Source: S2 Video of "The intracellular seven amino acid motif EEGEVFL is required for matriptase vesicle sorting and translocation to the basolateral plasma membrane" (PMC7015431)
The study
The authors ask which parts of human matriptase, a type 2 transmembrane serine protease, matter for where it goes in epithelial cells. They fuse EGFP to the N-terminal fragment of matriptase (Met-1 to Gly-149: cytoplasmic domain, transmembrane domain, half of the SEA domain), make deletion and point mutants, and express them in cultured cells.

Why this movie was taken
It is one of four live movies comparing the unmodified fusion protein with mutants. According to the caption, this one shows CD-Del-EGFP, in which the cytoplasmic domain (Gly2-Arg54) is removed, transiently expressed in MDCK (dog kidney epithelial) cells on glass-bottom dishes at 37°C, 5% CO2. Laser scanning confocal, single panel; green is EGFP, marking the fusion protein. No other marker is shown; untransfected cells would not be visible. The printed clock runs from 0 to 179.74 s over 210 frames, about 0.86 s apart; the caption's times imply 1.29 s per frame, and this mismatch is unexplained. Scale bar 10 µm. No construct label is printed in the frames.

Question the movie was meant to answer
Where in the cell is the EGFP signal without the cytoplasmic domain, and does it move over time?

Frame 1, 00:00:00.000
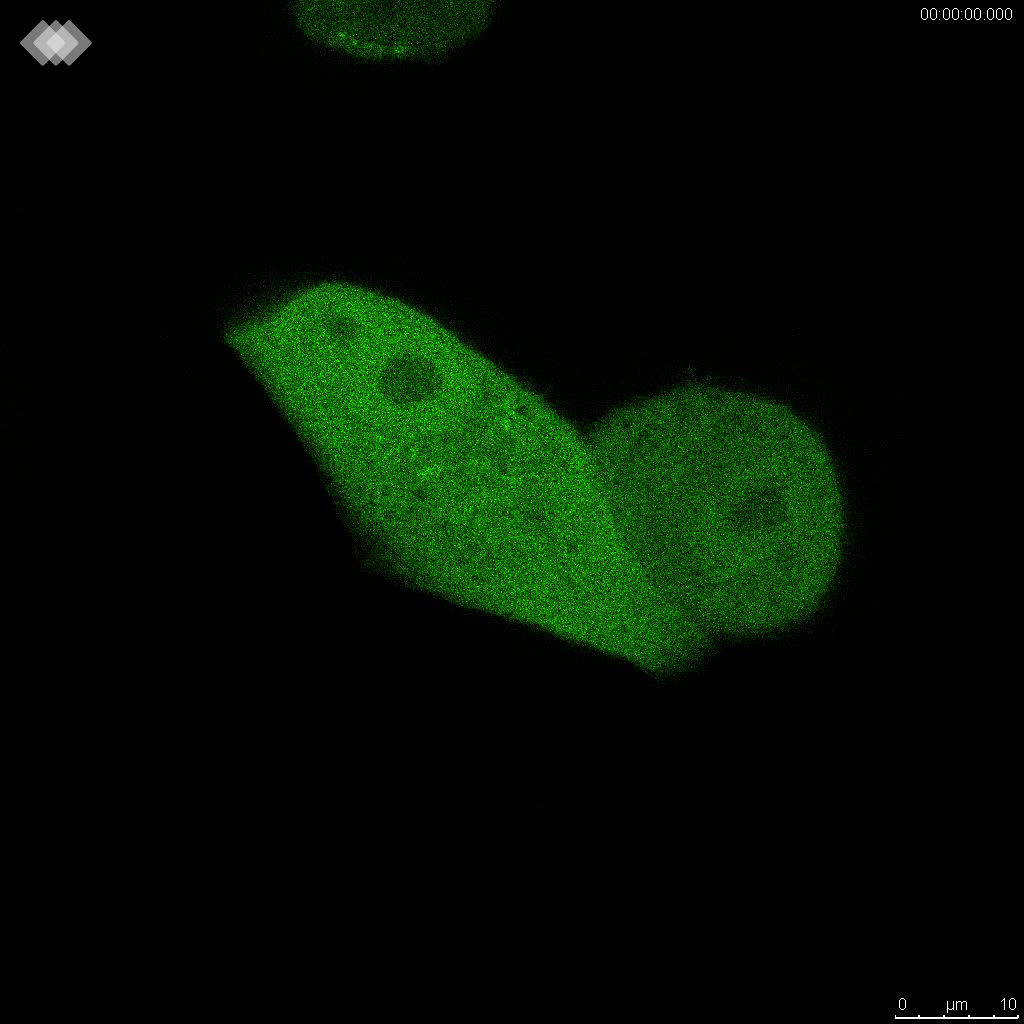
Matriptase is a type 2 membrane protease: its N-terminus stays in the cytosol, a single transmembrane segment anchors it, and the rest enters the ER lumen and ends up outside the cell. In polarized epithelia, it is known to travel through the Golgi mainly to the basolateral membrane. The MDCK cells here carry a truncated fusion lacking the cytoplasmic domain but retaining the transmembrane segment and half the SEA domain, so the movie tests whether the cytoplasmic tail is needed for correct placement and traffic.

At the start, the fusion's EGFP is spread through the cell body, brighter in the elongated cell than in its rounder neighbour, probably reflecting uneven transient expression. Neither cell has a sharp plasma-membrane rim, their contact is not enriched, and no ER network or dark nucleus stands out. The dim round patches, up to about 5 µm across, are probably nucleoli within an EGFP-filled nucleus, since they retain some signal, though vacuoles are possible. That pattern suggests much of the EGFP is soluble, either from failed membrane insertion or cleavage; EGFP alone cannot distinguish these. A few brighter specks in the elongated cell, and along the edge of a third cell, may be a minor membrane-bound or aggregated pool. One frame cannot show whether they move.

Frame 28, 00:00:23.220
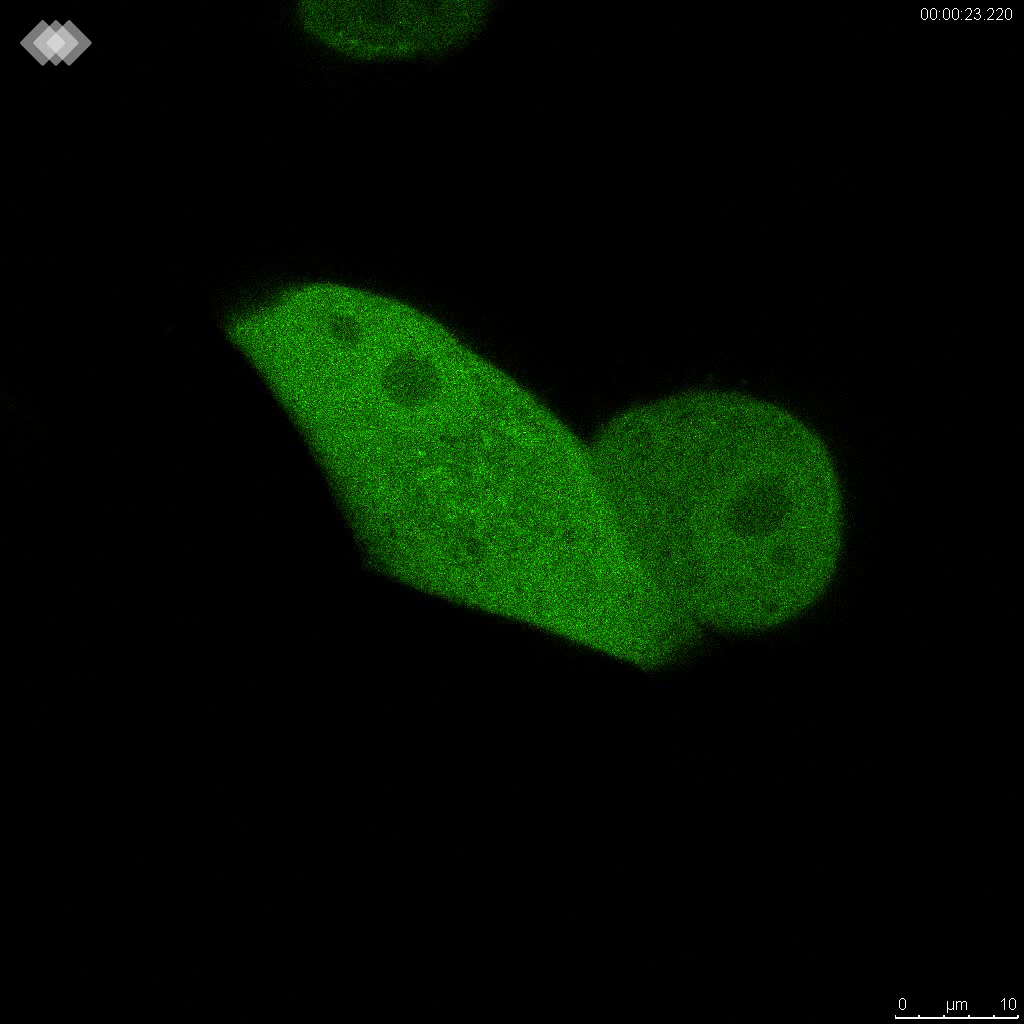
Over these 23 seconds the truncated fusion keeps its distribution: EGFP still fills the cell bodies, and neither the outer membrane nor the contact between the two cells gains signal. This stillness doesn't mean the molecules are stuck, because a soluble pool diffusing within seconds would look equally constant; bleaching recovery would be needed to tell.

The two dim bodies in the elongated cell hold their places within a smooth, speck-free region, while the rest of the cell is granular. That strengthens the reading of nucleoli inside an EGFP-filled nucleus. The neighbour's dim body and a smaller one beside it become clearer, probably through a slight focus shift.

The fine specks stay clustered in the granular cytoplasm and become more distinct rather than dispersing. Their pattern changes only gradually: many specks can still be recognised about ten seconds later, and I can follow none from one part of the cell to another. They could be small membrane compartments jostling locally or coming into the focal plane, but they provide no evidence of directed traffic. The third cell's edge specks become less distinct, without visibly moving inward.

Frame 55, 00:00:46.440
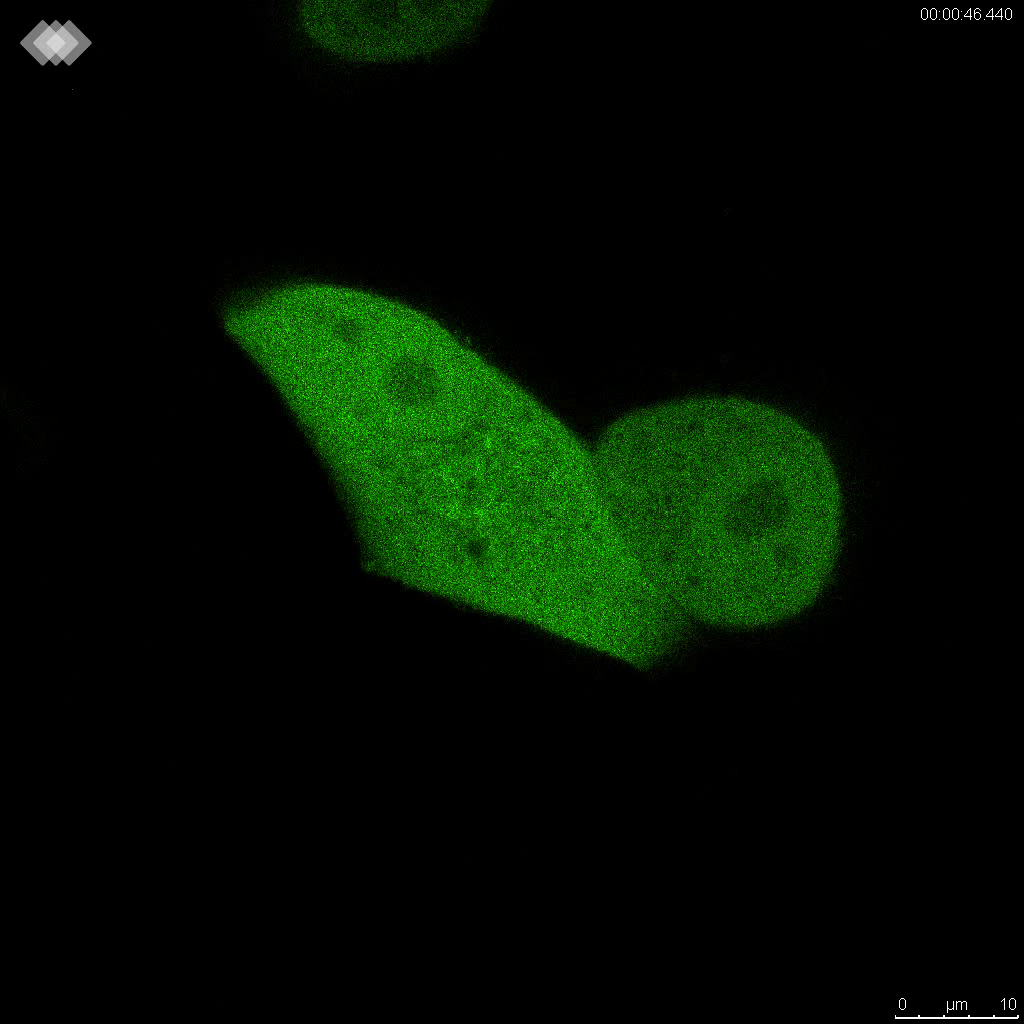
The truncated fusion remains mostly diffuse, with no build-up at the outer membrane or the cell-cell contact, so nothing yet suggests net delivery to the surface. Its minor punctate pool stays in the elongated cell's granular cytoplasm, beside the presumed nucleus, and stands out more clearly. Individual specks flicker, but the overall pattern shifts only over ten seconds or so, and the group neither disperses nor sends a traceable carrier to the edge. A juxtanuclear cluster like this could be Golgi or endosomal membrane holding some intact, membrane-inserted fusion, though without an organelle marker aggregates remain possible.

A small body in the cytoplasm below the cluster gradually becomes darker and sharper. It is probably a vacuole or other organelle that excludes soluble EGFP, coming into focus or enlarging slightly. Similar small dark spots appear in the rounder neighbour, which favours a focus shift. The larger nucleolus-like bodies hold their places. The third cell's edge specks are no longer distinct, and I see no route by which they left.

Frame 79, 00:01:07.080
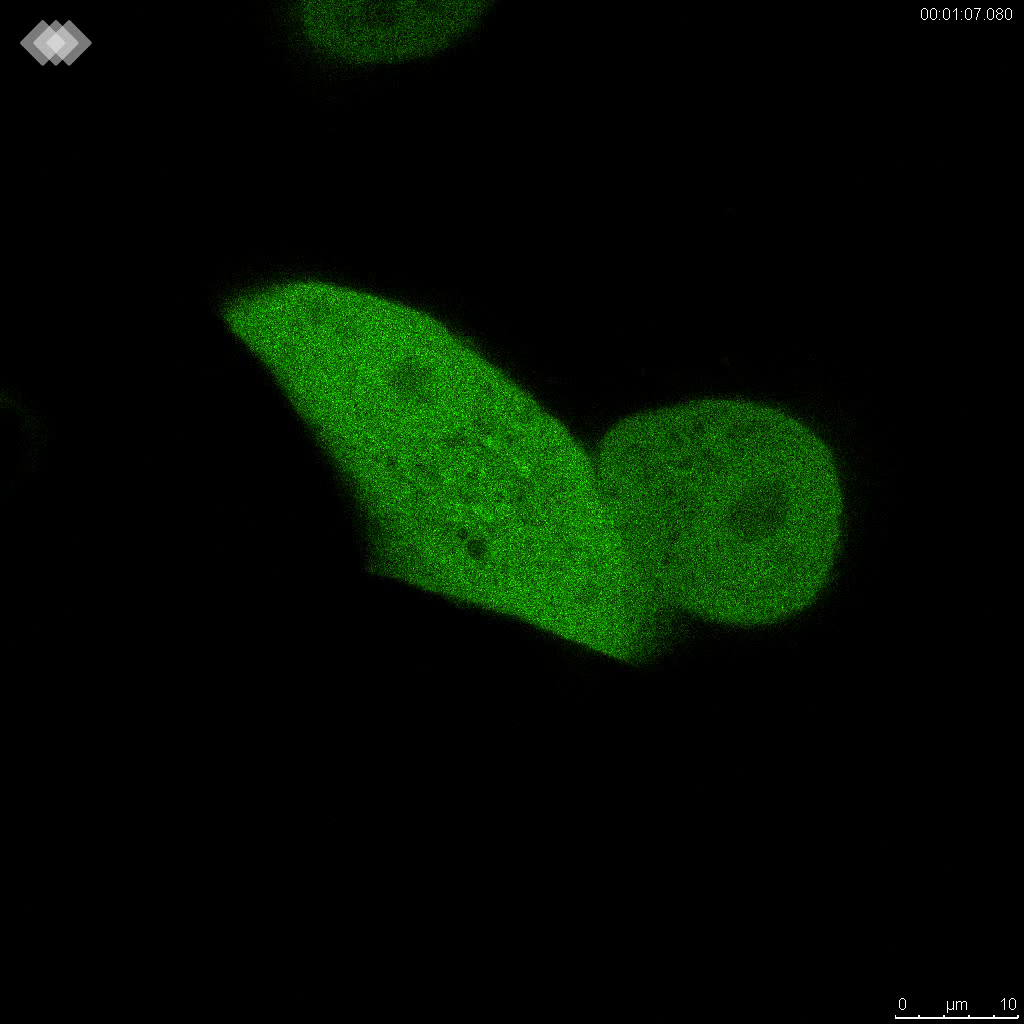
The truncated fusion stays mostly diffuse, still with no enrichment at the outer membrane or along the cell-cell contact. Its punctate pool remains beside the nucleus of the elongated cell, as specks and short streaks that change gradually over ten seconds or more, without a carrier I can follow outward. Such lasting, slightly elongated elements fit tubules or cisternae of a Golgi or endosomal cluster, though aggregates drifting through the plane are not excluded. The rounder neighbour carries a few fainter specks and short streaks of its own, in the cytoplasm beside its large dim body.

In the elongated cell, the two nucleolus-like bodies fade while the cytoplasmic dark body sharpens and smaller ones appear beside it. Opposite changes at different places, with the cell's contact edge also shifting, point to a slow focus change rather than nucleolar disassembly or new vacuoles. In the rounder neighbour, a smooth zone about 10% brighter than the surrounding cytoplasm encloses the dim bodies throughout. This is probably its nucleus, supporting a soluble EGFP-containing product that enters the nucleus.

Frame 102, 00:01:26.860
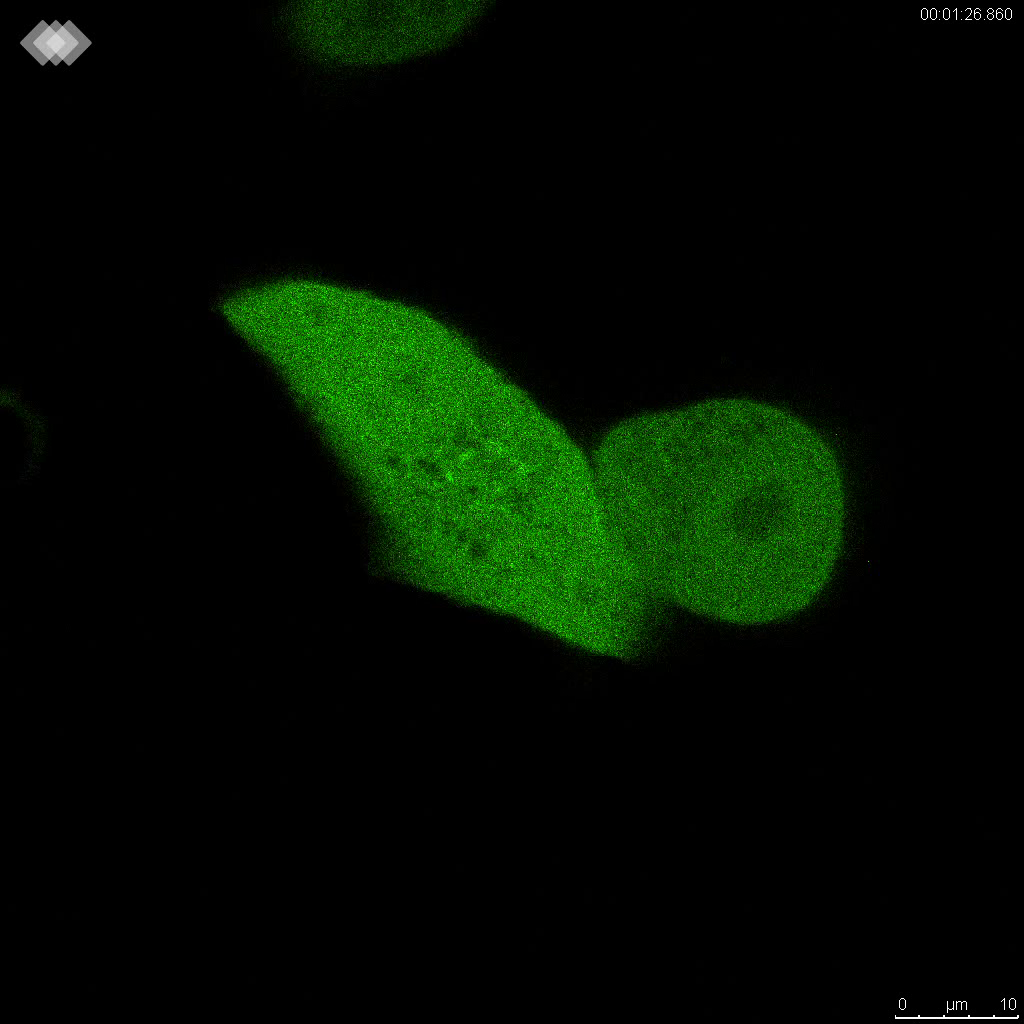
The fusion's small punctate pool resolves into longer membrane-like elements while most EGFP stays diffuse, and neither the outer membrane nor the cell-cell contact gains signal. Beside the elongated cell's presumed nucleus, one straight streak about 4 µm long, on the side facing the neighbour, stays recognisable from roughly 71 to 87 s, alongside shorter streaks and specks. The cluster stays put and I can follow nothing from it to the edge. A lasting element of that length fits a Golgi or endosomal tubule or cisterna better than a compact aggregate, but without a marker that remains a guess.

Along the cluster's flank, several dark bodies of about 1 µm become distinct while the larger one below loses contrast. They are probably organelles that exclude soluble EGFP, moving through the focal plane or revealed by its drift. The nucleolus-like bodies fade further, which also fits drift. So does a weak, crescent-shaped rim around a dark interior that has come into view at the border of the field, apart from the expressing cells; it could be a bleb or part of another cell.

In the rounder neighbour, the smooth nuclear zone persists and small dark spots and faint streaks lie in the cytoplasm beside it, keeping the case for a nucleus filled with soluble EGFP.

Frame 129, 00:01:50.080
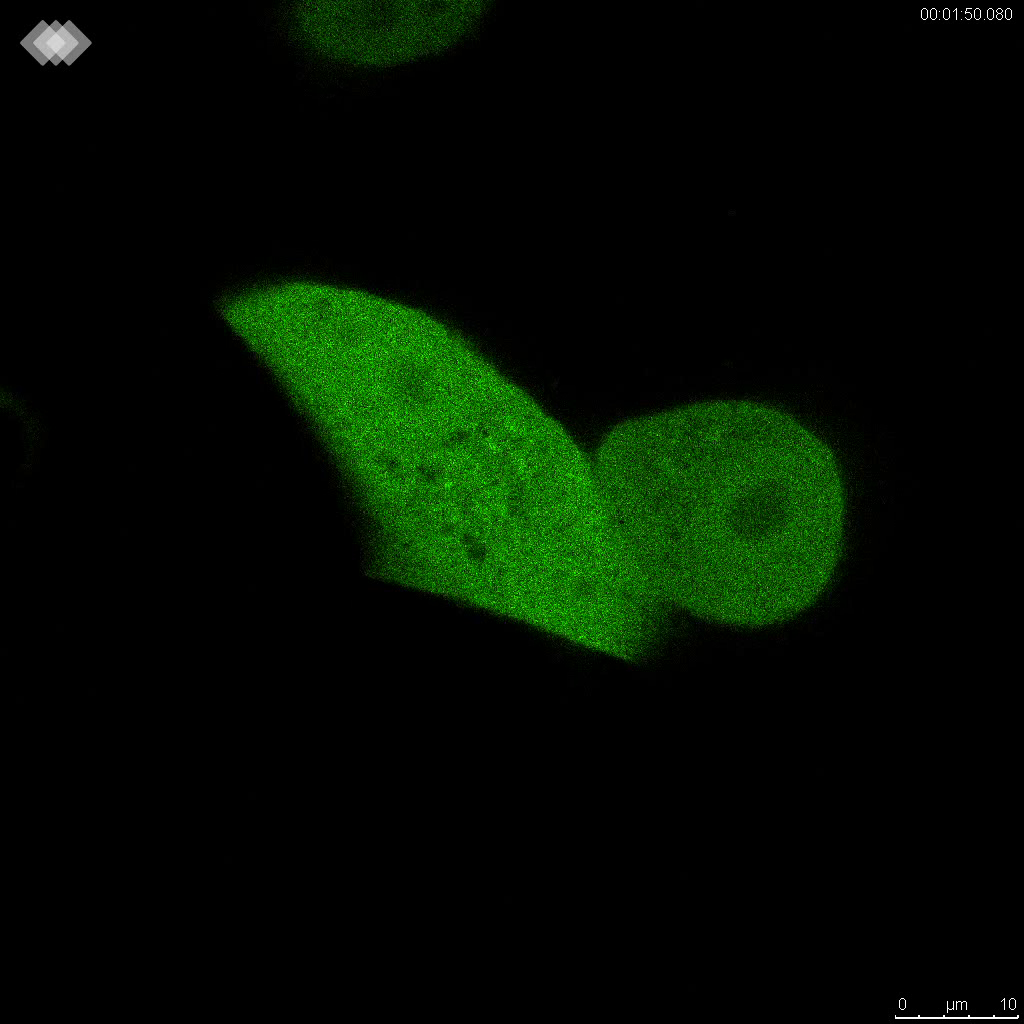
The truncated fusion still shows no sign of reaching the surface: most EGFP stays diffuse, with no rim at the outer membrane or along the cell-cell contact. Beside the elongated cell's nucleus, the punctate pool persists throughout. The long streak is no longer visible, while a compact bright speck next to the flanking dark bodies holds its place and short curved elements remain around it; none can be followed outward. Mixed dots and curved pieces could be one membrane system cut at different depths, so compact specks here need not mean aggregates. The rounder neighbour also shows small curved streaks among dark spots, beside its nuclear zone.

The dark bodies along the cluster's flank stay within about a micron of their starting places, so they are probably lasting, EGFP-excluding organelles such as vacuoles or lysosomes. The larger one below regains contrast and its smaller companions.

The main nucleolus-like body is faintest at about 95 s and then returns at the same site, while the faint rim at the border of the field peaks at about the same time and then weakens. This marks a slow focus drift that reverses direction, rather than nucleolar change. The neighbour's dim body persists within its smooth zone, still consistent with soluble EGFP in the nucleus.

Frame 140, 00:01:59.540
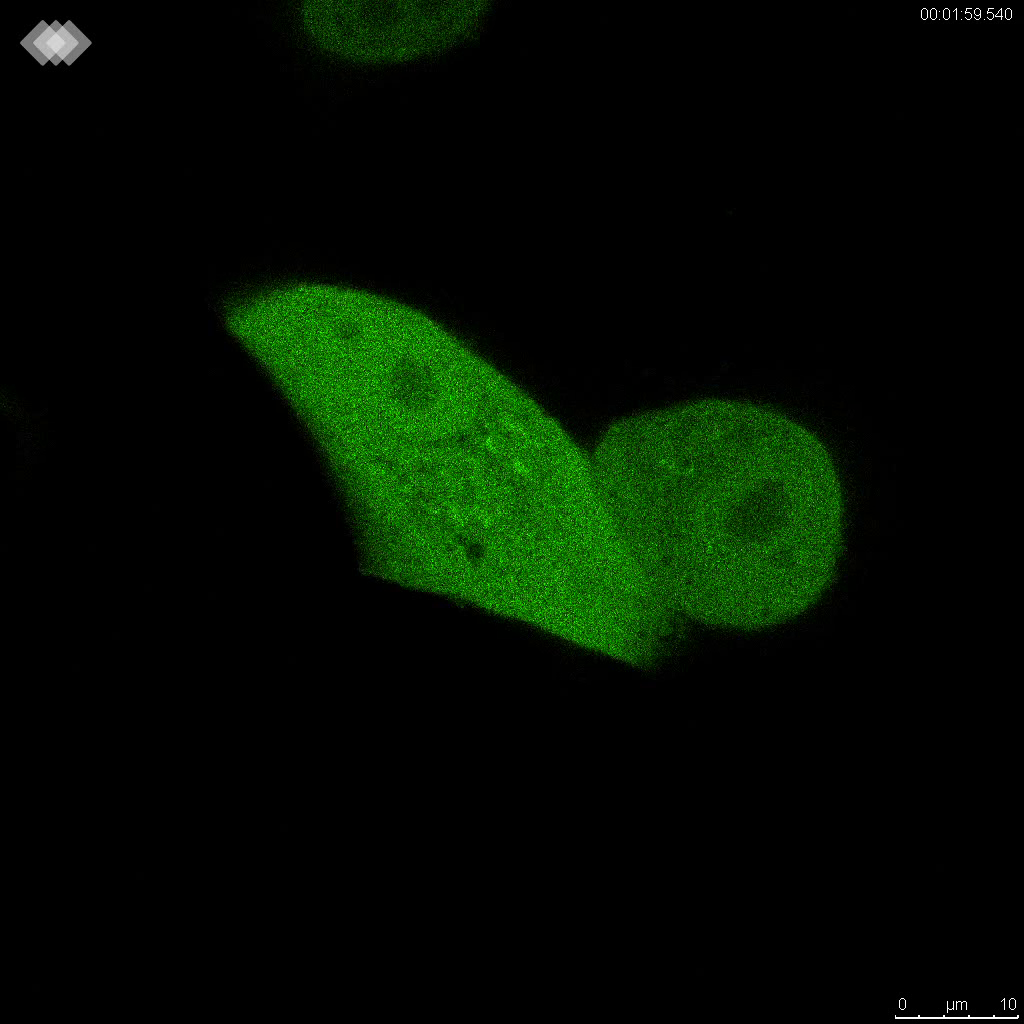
The truncated fusion's small punctate pool is clear in both cells, while most EGFP stays diffuse and neither the outer membrane nor the cell-cell contact gains signal. In the elongated cell, the bright elements come to lie as short streaks on the side toward the neighbour and as a wavy, broken chain about 5 µm long just above the lasting dark body. I can follow none outward. In the neighbour, a curved streak about 3 µm long sharpens in the cytoplasm beside its smooth nuclear zone, passing around a small dark spot. Curved elements lasting for seconds, in a similar juxtanuclear place in two cells, fit Golgi or endosomal membranes holding some inserted fusion better than compact aggregates, though only a marker could settle it.

Both nucleolus-like bodies in the elongated cell regain contrast at their old sites as the small dark bodies along the cluster's flank fade. That again suggests focus drift, which may also have brought the neighbour's streak into sharper view, so this need not mean new trafficking.

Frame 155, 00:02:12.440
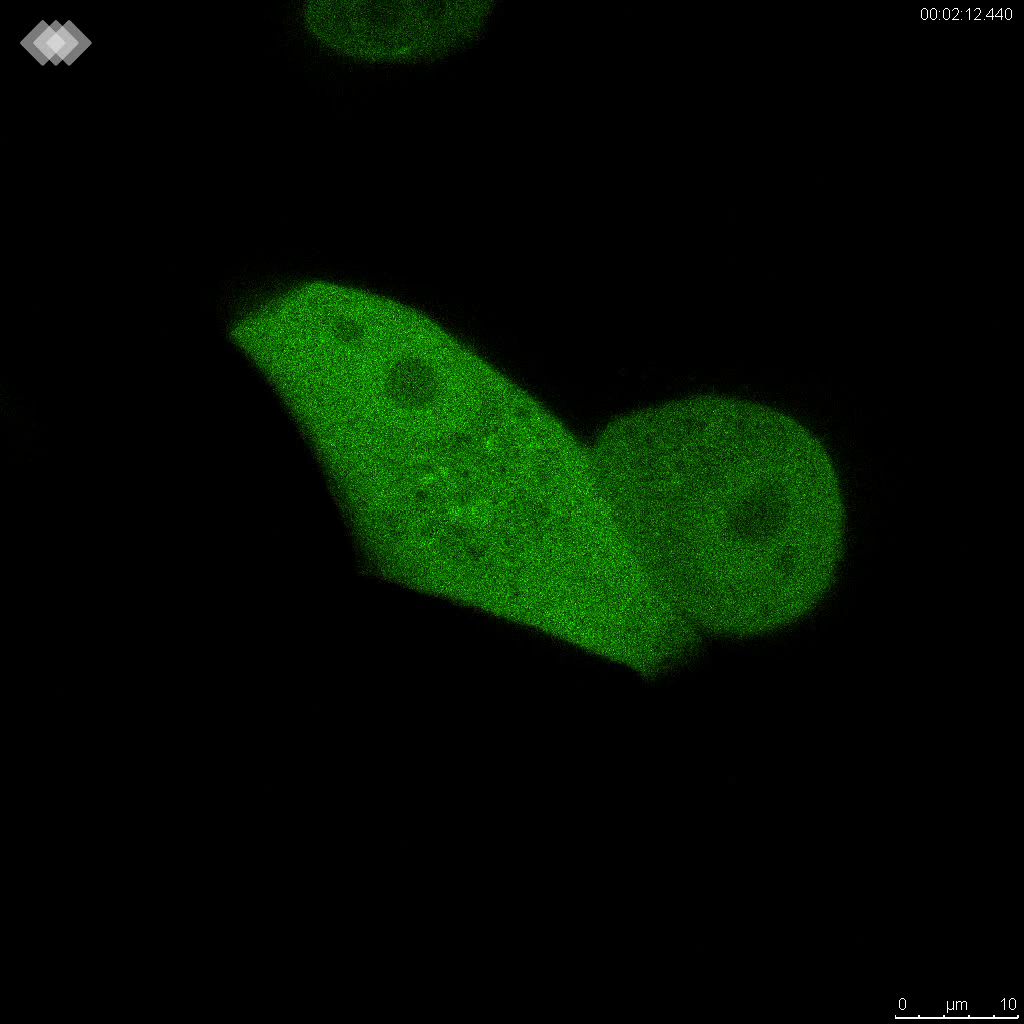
Most of the truncated fusion still behaves like a soluble protein that enters the nucleus freely. In the elongated cell, both nucleolus-like bodies become rounder and sharper at their old sites, inside a smooth zone that ends in a curved border against the granular cytoplasm. EGFP is about 15-20% brighter in that zone than in the cytoplasm, and about 10% brighter in the neighbour's nucleus, so the nuclear envelope is no obstacle. Free EGFP is known to spread about equally between the two compartments [PMC2843706]; the small excess here may simply reflect cytoplasmic organelles that exclude it. Without its tail, the fusion should be roughly 38 kDa, small enough to pass nuclear pores by diffusion, so uninserted full-length product could enter as well as a cleaved fragment.

The punctate pool dims on the side toward the neighbour, while the chain above the fading dark body persists and a pair of specks reappears near the nuclear border, with none traceable outward. The neighbour keeps a short bright streak beside its nuclear zone, and a short bright streak shows near the third cell's edge at the end. These changes fit lasting structures entering and leaving a drifting focal plane. Neither the outer membrane nor the cell-cell contact gains signal, so surface delivery remains undetected.

